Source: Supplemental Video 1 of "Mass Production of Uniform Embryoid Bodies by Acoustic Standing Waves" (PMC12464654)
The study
The authors use acoustic standing waves from four piezoelectric ceramics to gather human induced pluripotent stem cells (line NP0040-8) into embryoid bodies without a scaffold. After up to 24 h of ultrasound the aggregates are cultured on a shaker, then put through a small-molecule protocol (CHIR99021, then the Wnt inhibitors IWP2 and XAV939, with ascorbate) intended to direct them towards cardiomyocytes.

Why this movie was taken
It appears to belong to the set of videos following living aggregates during cardiac differentiation. The caption gives only the video number, so the day of differentiation, the ultrasound frequency and the seeding density are not known. It is a single greyscale transmitted-light field with no fluorescent marker; the large, mostly dark rounded objects are the cell aggregates, several of them cut by the frame edge. Scale bar 100 µm. No clock is printed and the frame interval is not stated; the file has 151 frames.

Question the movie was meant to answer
What, if any, movement do the aggregates show, in which of them and where, and does it have a pattern over time?

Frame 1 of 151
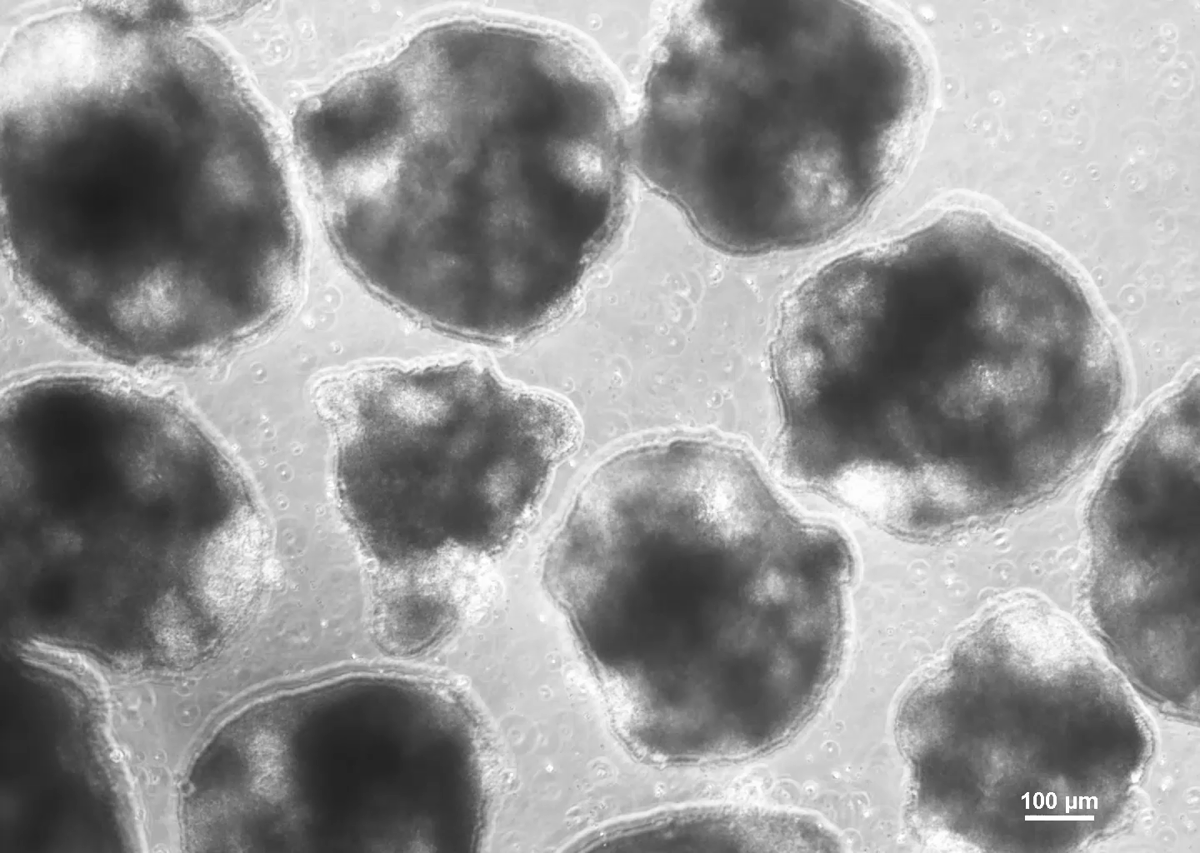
These are three-dimensional aggregates of human iPS-derived cells, held together by cell-cell adhesion and their own matrix and pushed towards heart muscle by switching Wnt signalling first on, then off. If the protocol has worked, some cells will have become cardiomyocytes. In such cells, known from other work, spontaneous depolarisation opens calcium channels, calcium released from the sarcoplasmic reticulum drives actin-myosin shortening, and gap junctions pass the impulse to neighbours, so a connected patch twitches as one. The movie tests for this without a marker: a beating region should pull its surroundings and relax repeatedly, whereas drifting aggregates would move as rigid bodies.

At this moment the aggregates are compact and mature-looking, most about 400-500 µm across, with continuous, fairly smooth borders that suggest a cohesive surface layer. Their interiors are uneven: dark regions are thick or dense tissue that blocks light, and paler patches are probably thinner or looser tissue, perhaps small cavities. Neither identifies muscle, nor do dark cores prove cell death. The smaller central aggregate is lobed, with a bud at its lower end, and the two upper aggregates touch at a narrow junction, where they could be adhering or starting to fuse. A single frame cannot show whether any of them contracts.

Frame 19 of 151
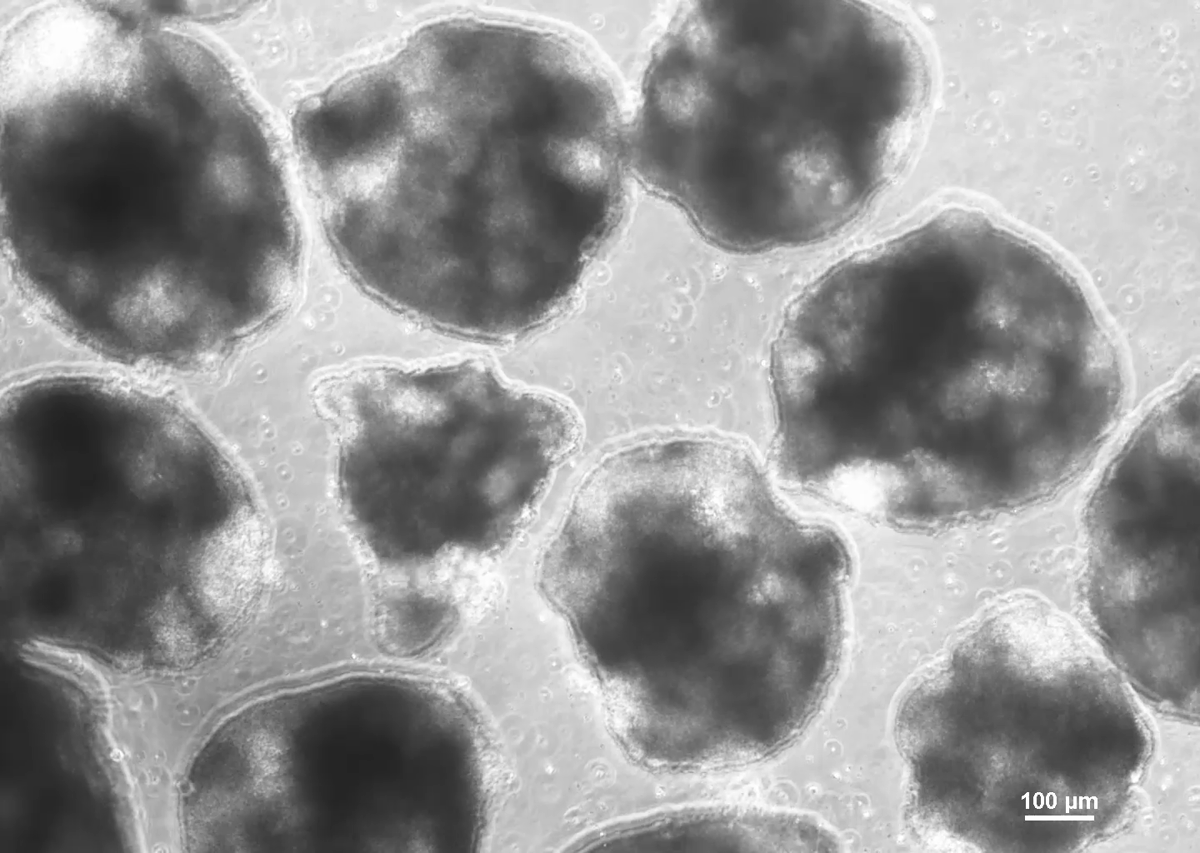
Many aggregates now pull and recover one after another, the first evidence here that their tissue shortens actively. The lower-right aggregate's capped wall draws in by about 18 µm between frames 3 and 7 and is back by about frame 13, while the left-edge aggregate's lower-right border draws in by about 19 µm from frame 5 and recovers as fast. The right-edge aggregate's flank bulges by about 10 µm around frames 7-13, then settles. The large right-hand aggregate rests until frame 16, then pulls its lower wall in by about 12 µm within three frames as dense tissue moves into the pale patch beside it. Its upper border barely moves, so this is deformation and not rigid drift; the aggregate just below shifts slightly away, probably pushed through their contact.

The upper-right aggregate and the two cut by the lower-left corner and the bottom edge also move and return. The different timings argue against one shared disturbance or focus change and suggest separate pacemakers. Cardiomyocyte contraction is the likely cause, but repetition is still needed to establish beating. The upper-middle aggregate stays at rest, and the small lobed one changes internally only at frames 17-18.

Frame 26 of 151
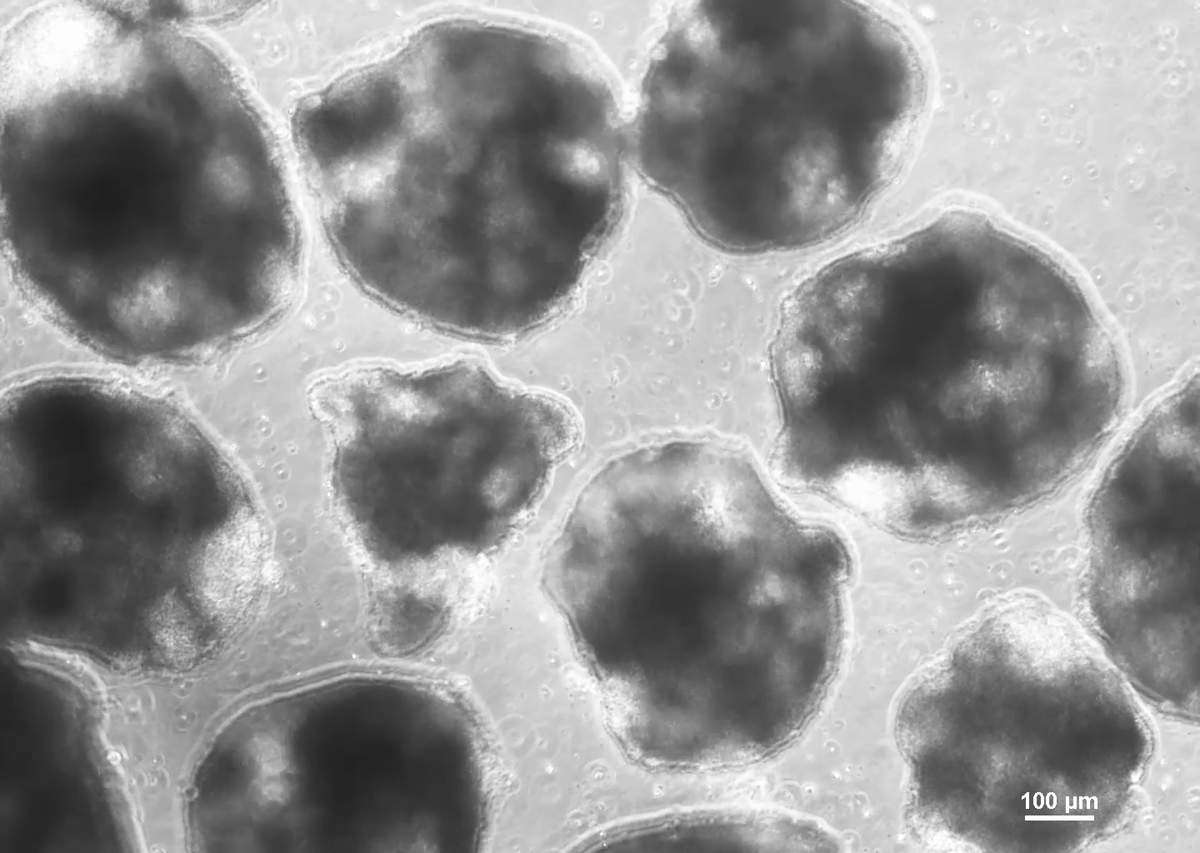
The large right-hand aggregate relaxes, giving the missing half of its contraction cycle. Between about frames 22 and 25 its lower wall moves back outward and the pale region beside it reopens. Recovery after inward pulling fits cardiomyocytes clearing calcium and releasing actin-myosin tension, with matrix and stretched neighbouring cells probably supplying the recoil; permanent compaction would not reverse like this.

Fast-cycling aggregates give the first repetition. The corner aggregate pulls again about 16 frames after its first movement, the bottom-edge one about 15 frames after, and the upper-right one dims its left pale patch again after some 12.5 frames.

By frame 26 other tissue starts. The aggregate touching the large one from below draws in its upper-left margin and its granular upper zone darkens, suggesting that shortening tissue has thickened there or shifted out of focus. The lower-left aggregate's side wall moves in by about 10 µm within two frames. The small lobed aggregate's left wall drifts outward by about 5 µm after its internal change at frames 17-18, a possible slow contraction. The debris between them stays put, excluding a stage shift. A second contraction of the right-hand aggregate is still needed to show its rhythm.

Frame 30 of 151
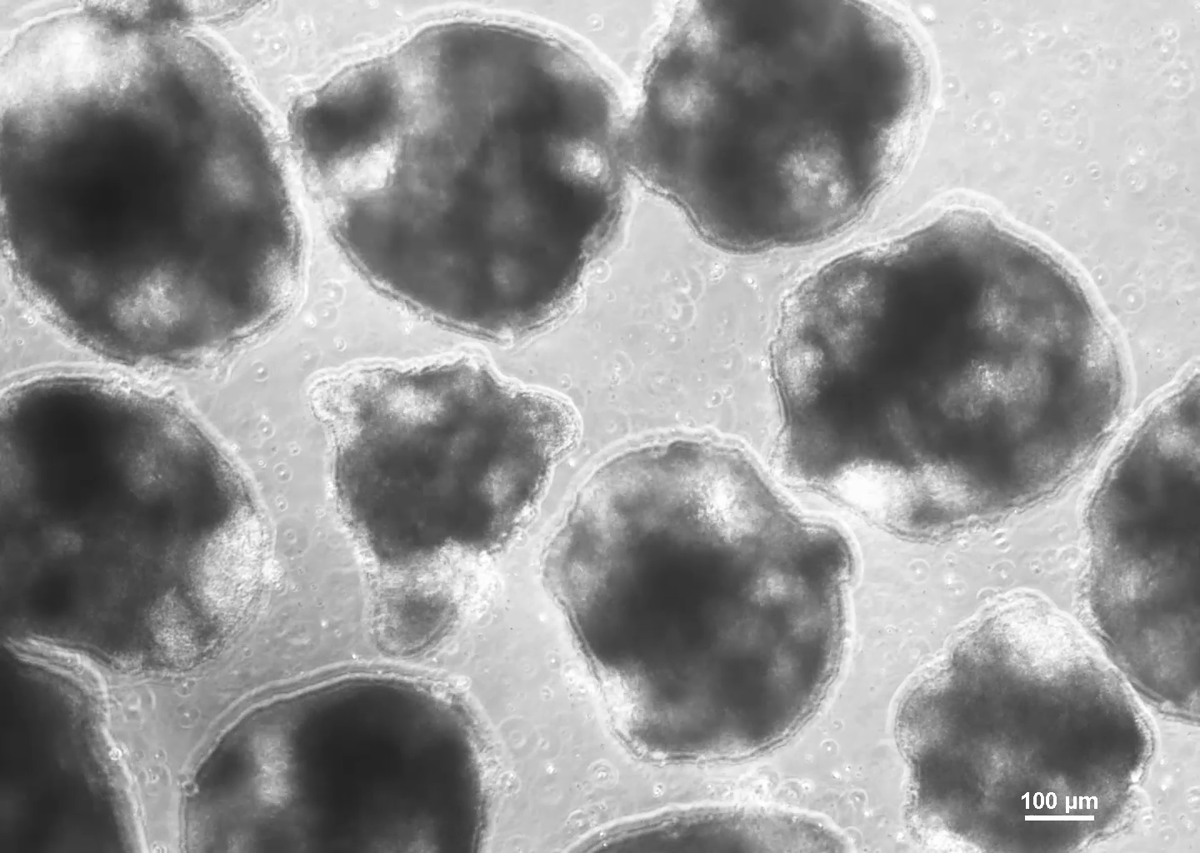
The upper-middle aggregate now contracts. Its lower-left wall draws in by roughly 16 µm between frames 27 and 30, changing from a rounded bulge to a nearly straight flank, while the adjacent pale patch becomes sharper and brighter and its far left end is pushed outward by several µm. Shortening tissue inside probably pulls on that flank and squeezes its contents toward the free end. The right flank and the junction with its neighbour move much less, so the pull is local.

The aggregate below the large right-hand one deepens the pull it began at frame 26: its lower margin rises by about 12 µm and its granular zone stays dark. The lower-left aggregate holds its side wall about 16 µm in and is only starting to release it. The upper-left aggregate's pale cap dims around frames 28-29, probably as moving tissue spreads or shifts it.

The small lobed aggregate does the opposite: its left wall returns by a few µm, as expected if its outward shift was a contraction that is now ending. The upper-right aggregate regains its left pale patch. The large right-hand aggregate stays relaxed, so its own rhythm remains unproven.

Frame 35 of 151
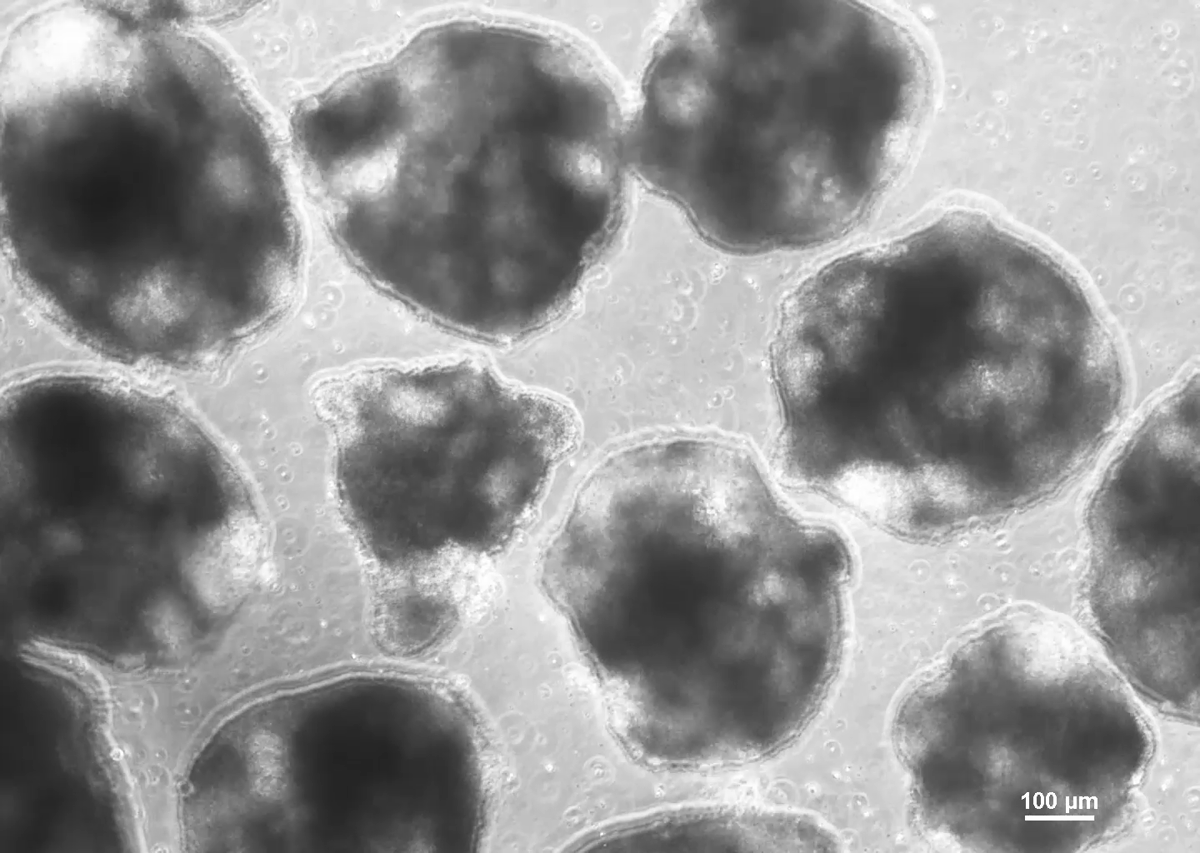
The lower-right aggregate contracts again at the same site as before. Its capped upper wall draws inward by roughly 18 µm from about frame 32 and its pale cap shrinks, about 28 frames after the same change at frames 3-7. The left-edge aggregate follows at frames 34-35: its lower-right border draws in by about 17 µm and the pale zone beside it narrows, about 29 frames after its pull at frame 5. The upper-right aggregate dims its lower pale patch a third time, keeping its cycle of about 12.5 frames. Cardiomyocyte patches firing again from their own pacemakers fit these similar but unequal intervals; for the two slower aggregates, two events cannot yet prove a regular period.

Other tissue relaxes. The aggregate below the large right-hand one lengthens as its lower margin moves back out, the upper-left cap re-brightens, and the lower-left aggregate regains its width. The upper-middle flank is still straight, so that aggregate holds its contraction longer than its neighbours and only begins to let go by frame 35. The small lobed aggregate is back in its narrow shape. The large right-hand aggregate stays quiet, which argues against one common rhythm.

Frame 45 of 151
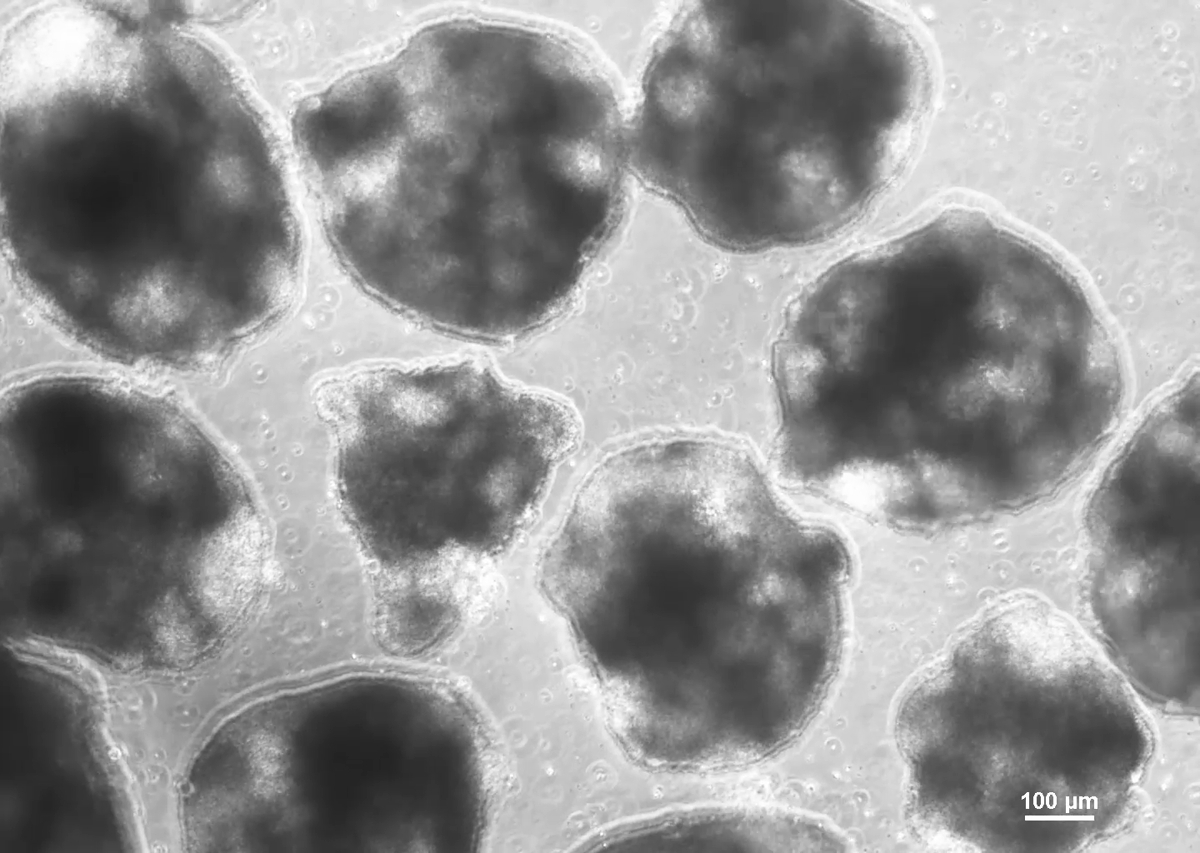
The large right-hand aggregate contracts a second time. It stays quiet through frame 43; then, by frame 45, its lower wall draws inward and dense tissue again breaks up the pale zone there. Its upper-left wall dimples while its mid-left wall starts to bulge, so the pull reshapes much of the aggregate. The same site shortened about 27 frames earlier. Fast onset after a long rest fits a cardiomyocyte network fired by a slow pacemaker, though one interval does not prove regularity.

The upper-middle aggregate relaxes around frames 36-40: its flank rounds out again and its left pale patch dims, so the straight flank was the contracted state. The lower-right aggregate pushes its capped wall back out, mostly by frame 41, and the left-edge one regains its pale flank and lower border. These reversals support contraction rather than compaction.

The right-edge aggregate begins its second event at frames 44-45, about 37 frames after its first, its inner pale patch brightening as the flank starts to bulge. The corner and bottom-edge aggregates pull a third time, and the upper-right one keeps its fast cycle. The small lobed aggregate stays at rest.

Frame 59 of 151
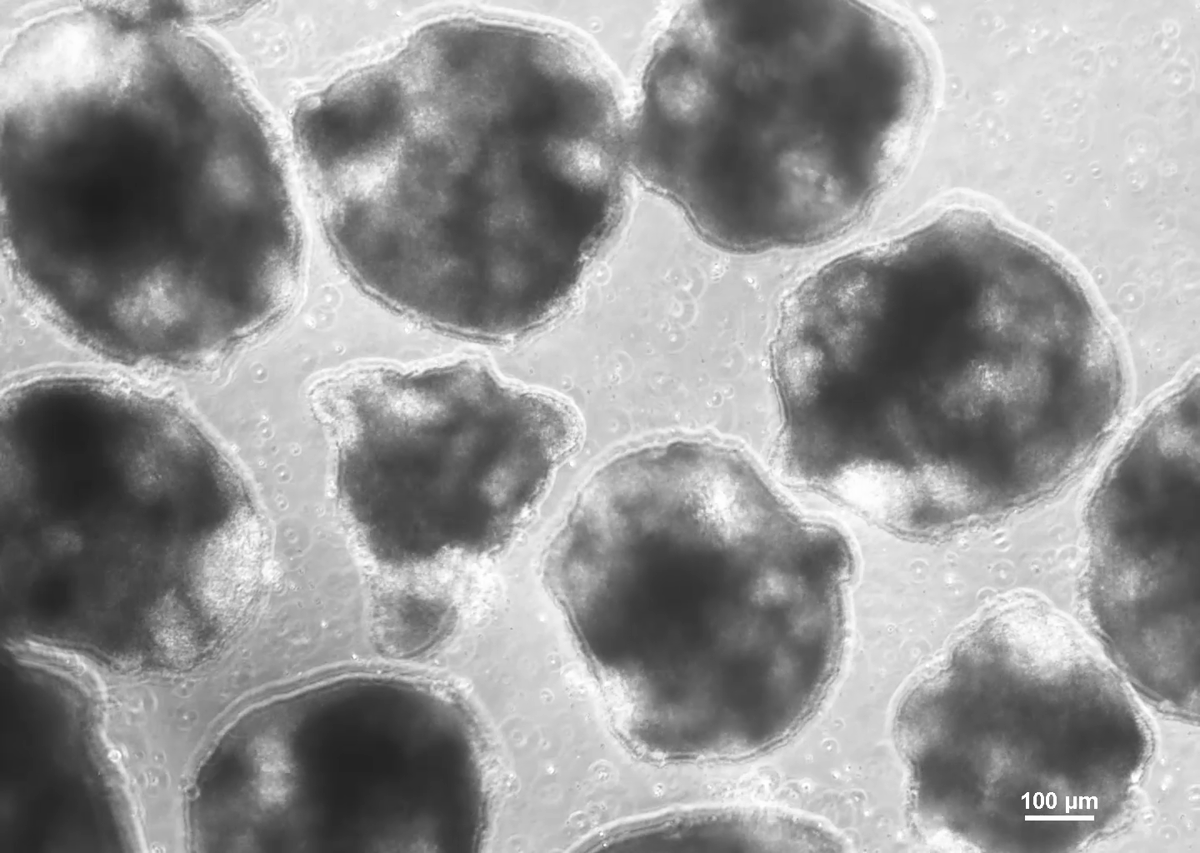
The aggregate touching the large right-hand one contracts again at its earlier site. By frame 57 its upper-left margin draws inward and its granular upper zone darkens, about 29.5 frames after its previous pull. Slow, self-firing cardiomyocytes are the likely source.

The small lobed aggregate also repeats, so it too is active. Its interior changes abruptly at frames 54-56, then its left wall starts to drift outward, about 37 frames after the same sequence at frames 17-18. The upper-left cap dims again around frames 55-57, about 27 frames after its last dimming, and the lower-left aggregate draws in its side wall at frames 57-58, about 32 frames after. The upper-right, corner and bottom-edge aggregates keep cycling two to three times faster. Each aggregate thus seems to have its own pacemaker, with rates that differ widely even in shared medium.

The right-edge flank reaches its full bulge near frame 48 and returns by about frame 54. The large right-hand aggregate relaxes, its wall and pale zone mostly recovered by frame 53. Its lower neighbour follows it by about 11 frames this time, against about 9 before, which argues against electrical coupling through their contact.

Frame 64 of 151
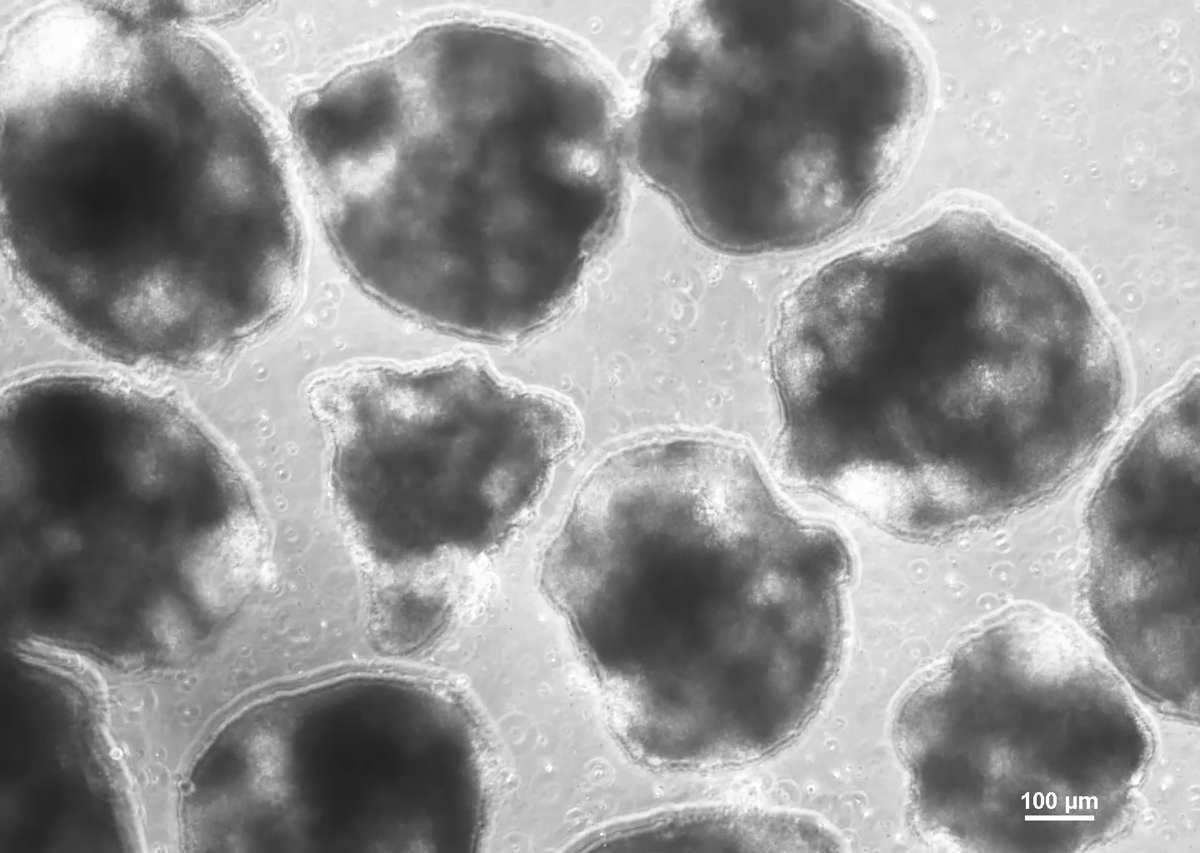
The lower-right aggregate contracts a third time at the same site, strong evidence for a steady rhythm. Its upper wall draws inward by about 17 µm from frames 60-61 and its pale cap becomes smaller; its two intervals are both about 28 frames. Repeated firing of a cardiomyocyte patch from its own pacemaker is the likely cause.

The left-edge aggregate also repeats: its lower border draws in and its pale right flank narrows at frames 63-64, about 29 frames after its last pull. The two touching upper aggregates change together around frames 62-64. The upper-right one dims its left pale patch, as it does every 12-13 frames, and the upper-middle one begins a new contraction, about 36 frames after its last. Because the upper-right one has cycled twice in between without its partner moving, this overlap could be coincidence; conduction of only some beats, or mechanical pulling, remains possible.

The upper-left cap re-brightens, the lower-left aggregate broadens, and the large right-hand aggregate's lower neighbour lengthens, all consistent with relaxation. The small lobed aggregate reaches its broadest shape near frame 63. The large right-hand aggregate remains at rest.

